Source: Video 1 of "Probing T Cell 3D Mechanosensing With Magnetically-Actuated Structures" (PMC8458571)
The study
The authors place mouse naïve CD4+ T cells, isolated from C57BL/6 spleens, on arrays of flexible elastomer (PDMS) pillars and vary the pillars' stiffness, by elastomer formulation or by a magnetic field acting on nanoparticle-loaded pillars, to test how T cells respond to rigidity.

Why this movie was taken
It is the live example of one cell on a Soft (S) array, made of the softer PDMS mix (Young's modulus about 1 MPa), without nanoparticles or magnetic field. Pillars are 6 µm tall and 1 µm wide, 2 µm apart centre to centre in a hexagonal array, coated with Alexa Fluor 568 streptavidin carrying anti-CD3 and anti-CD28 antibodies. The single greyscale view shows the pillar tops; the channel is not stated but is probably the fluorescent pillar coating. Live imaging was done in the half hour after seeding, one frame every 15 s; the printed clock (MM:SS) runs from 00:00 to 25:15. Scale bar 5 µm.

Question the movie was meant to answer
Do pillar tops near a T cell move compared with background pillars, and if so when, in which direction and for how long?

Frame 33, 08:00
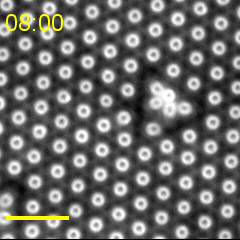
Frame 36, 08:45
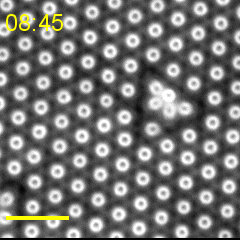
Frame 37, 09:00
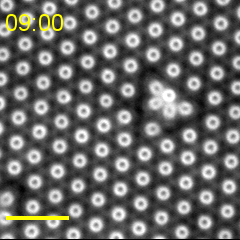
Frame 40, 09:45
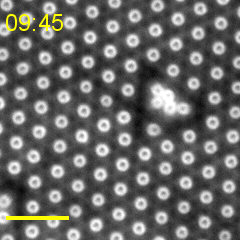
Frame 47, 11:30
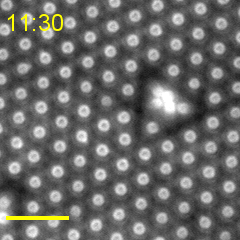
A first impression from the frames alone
Corner pillar and outside neighbour lean apart and recoil together, as if something wedges between them. Frames: by 07:45 the neighbour leans away from the triangle. The corner leans roughly the opposite way, along the triangle's edge and by eye perhaps slightly outside it, rather than toward the cluster centre. The notes record both relaxing by about 0.1 µm around 08:45. Inference: a pull toward the cluster does not readily explain the corner's direction. A protrusion or lobe of cell body pushed down between the two pillars would load both in opposite directions and release both at once. This would mean the soft array reports outward pushing as well as pulling. The notes considered wedging for the neighbour but not as the reason the corner turned. Two separate protrusions easing during one global dip remain possible, because the whole cluster eased then too.

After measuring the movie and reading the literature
Two leaning pillars are probably not wedged apart
Beside one T cell on soft pillars, a pillar leans inward and sideways while its neighbour leans outward, but their brief easing at about 8 minutes is shared by other pillars on the same side and exaggerated by focus, so it does not show that something is wedged between them.

Whether cell material lies between the two pillars cannot be tested here: only pillar tops are imaged. What can be tested is geometry, timing and specificity, for one pair in one cell.

The leans are real. At frame 33 the corner pillar is 0.49 µm from rest, pointing along and slightly outside the triangle edge; its neighbour is 0.34 µm from rest, down and left. They are 129-135 degrees apart. Along the line joining them the neighbour moves only 0.05 µm, the corner 0.40; a simple wedge should load both along that line.

The joint recoil is also in the pixels, but is not theirs alone: 8 of 9 deflected pillars eased by 0.04-0.09 µm from frame 33 to 37. Part of that is optical. Displacements follow the focus of background rings, and a refocus at 17:00 cut the measured lean of four pillars by 0.07-0.10 µm in one frame. Comparing frames with the same focus (32 against 34-36) leaves a real easing in about 5 of 9: the neighbour, corner, s167, s189 and BR. The upper and right pillars did not ease. This ruled out my first reading, a whole-cell easing; the change is regional, on the lower and left side. The neighbour and corner eased most, which favours the first reader, although the corner is level with s189.

Specificity is mixed. In frames 29-41 the pair remains correlated after removing focus and two other rim pillars (r=0.74, n=12). The same test gives 0.13 in frames 1-28, -0.13 in 29-67 and 0.27 in 70-102, and the neighbour follows TL and s167 more closely than the corner. A standing wedge should keep the pair linked, so the link is at best brief.

Timing is against the wedge. The corner turned sideways at frames 28-31 while the neighbour was relaxing, and swung back at frame 42 with the neighbour nearly still.

What remains is modest. Of six nearest rim pillars, three lean outward (0.2-0.5 µm), one joins transiently, one stays still and one leans inward, while the inner pillars are pulled in. That the cell margin pushes them is inference. The paper describes outward pushing on Hard arrays and inward pull on Soft, but its Fig. 2A shows membrane partway down soft pillars and Fig. 2B one positive Soft trace. Movie S2 has no comparable pair. Membrane imaging in z at a locked focal plane would decide.

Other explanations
1. One lobe wedged between corner and neighbour, about 8%. For: gap 2.4-2.6 µm against 2.0 at rest; in frames 29-41 the pair still correlates after removing seven other pillars (r=0.77, p=0.003) or focus plus s167 and s189 (r=0.74, p=0.006); the two are the largest easers at matched focus. Against: that link is absent elsewhere by the same test (0.13 in frames 1-28, -0.13 in 29-67, 0.27 in 70-102, none significant); frames 29-67 include the positive window. Neighbour-TL (0.94) and neighbour-s167 (0.82) are stronger and corner-TL (0.71) similar. The neighbour barely moves along the pair axis. The corner turned at 28->31 (+0.07, +0.20 µm) as the neighbour relaxed, and swung back at 41->42 (-0.08, -0.12) with the neighbour nearly still (-0.02, 0.00). An irregular lobe pushing off-axis is not excluded.
2. Outward pushing by the cell margin at separate rim sites, about 60% as cause of the neighbour's lean (compatible with the best explanation). For: 3 of 6 nearest rim pillars (left, s167, s189) sit 0.18-0.29 µm outward at frame 33 and 0.42-0.50 at frame 27. Against: the others do not (one -0.12 inward, one about 0, one +0.06 at frame 33 though +0.22 at 27). No membrane label.
3. Pure focus artefact, about 10%. Against: easing remains at matched focus in 5 of 9. For: refocus and focus correlations.
4. Tracking noise or rest-lattice error for the leans, under 3%.

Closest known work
PMC8458571 (source, opened in full) is nearest: same cell, same pillars, inward pull on Soft, outward pushing by inter-pillar processes on Hard, and an undiscussed positive Soft trace. Left as new: only that 3 of 6 nearest rim pillars of this one Soft cell lean outward by 0.2-0.5 µm while the inner ones lean inward.
PMC9184626 (opened, passages): CTL forces on PDMS micropillars; refers to mechanically active F-actin protrusions; no opposed pillar pair in the passages read.
PMC12307229 (abstract only): migrating leukocytes push outward with central actin; different setting.
PMC4696517 (abstract only): confined mitotic epithelial cells deform pillars; different cell.

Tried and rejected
Whole-cell easing, my first reading: rejected by the focus-matched comparison (about 5 of 9 pillars ease, upper and right ones do not). Pair-specific link: present in frames 29-41, absent in the wider periods. Correlation at zero lag (0.68 in frames 29-102, near 0 at other lags) does not separate wedge from focus or regional easing. Single-centroid tracking failed in the crowded cluster, replaced by a joint fit. Duplicate-frame check inconclusive. The focus slope for pillar R failed to fit.

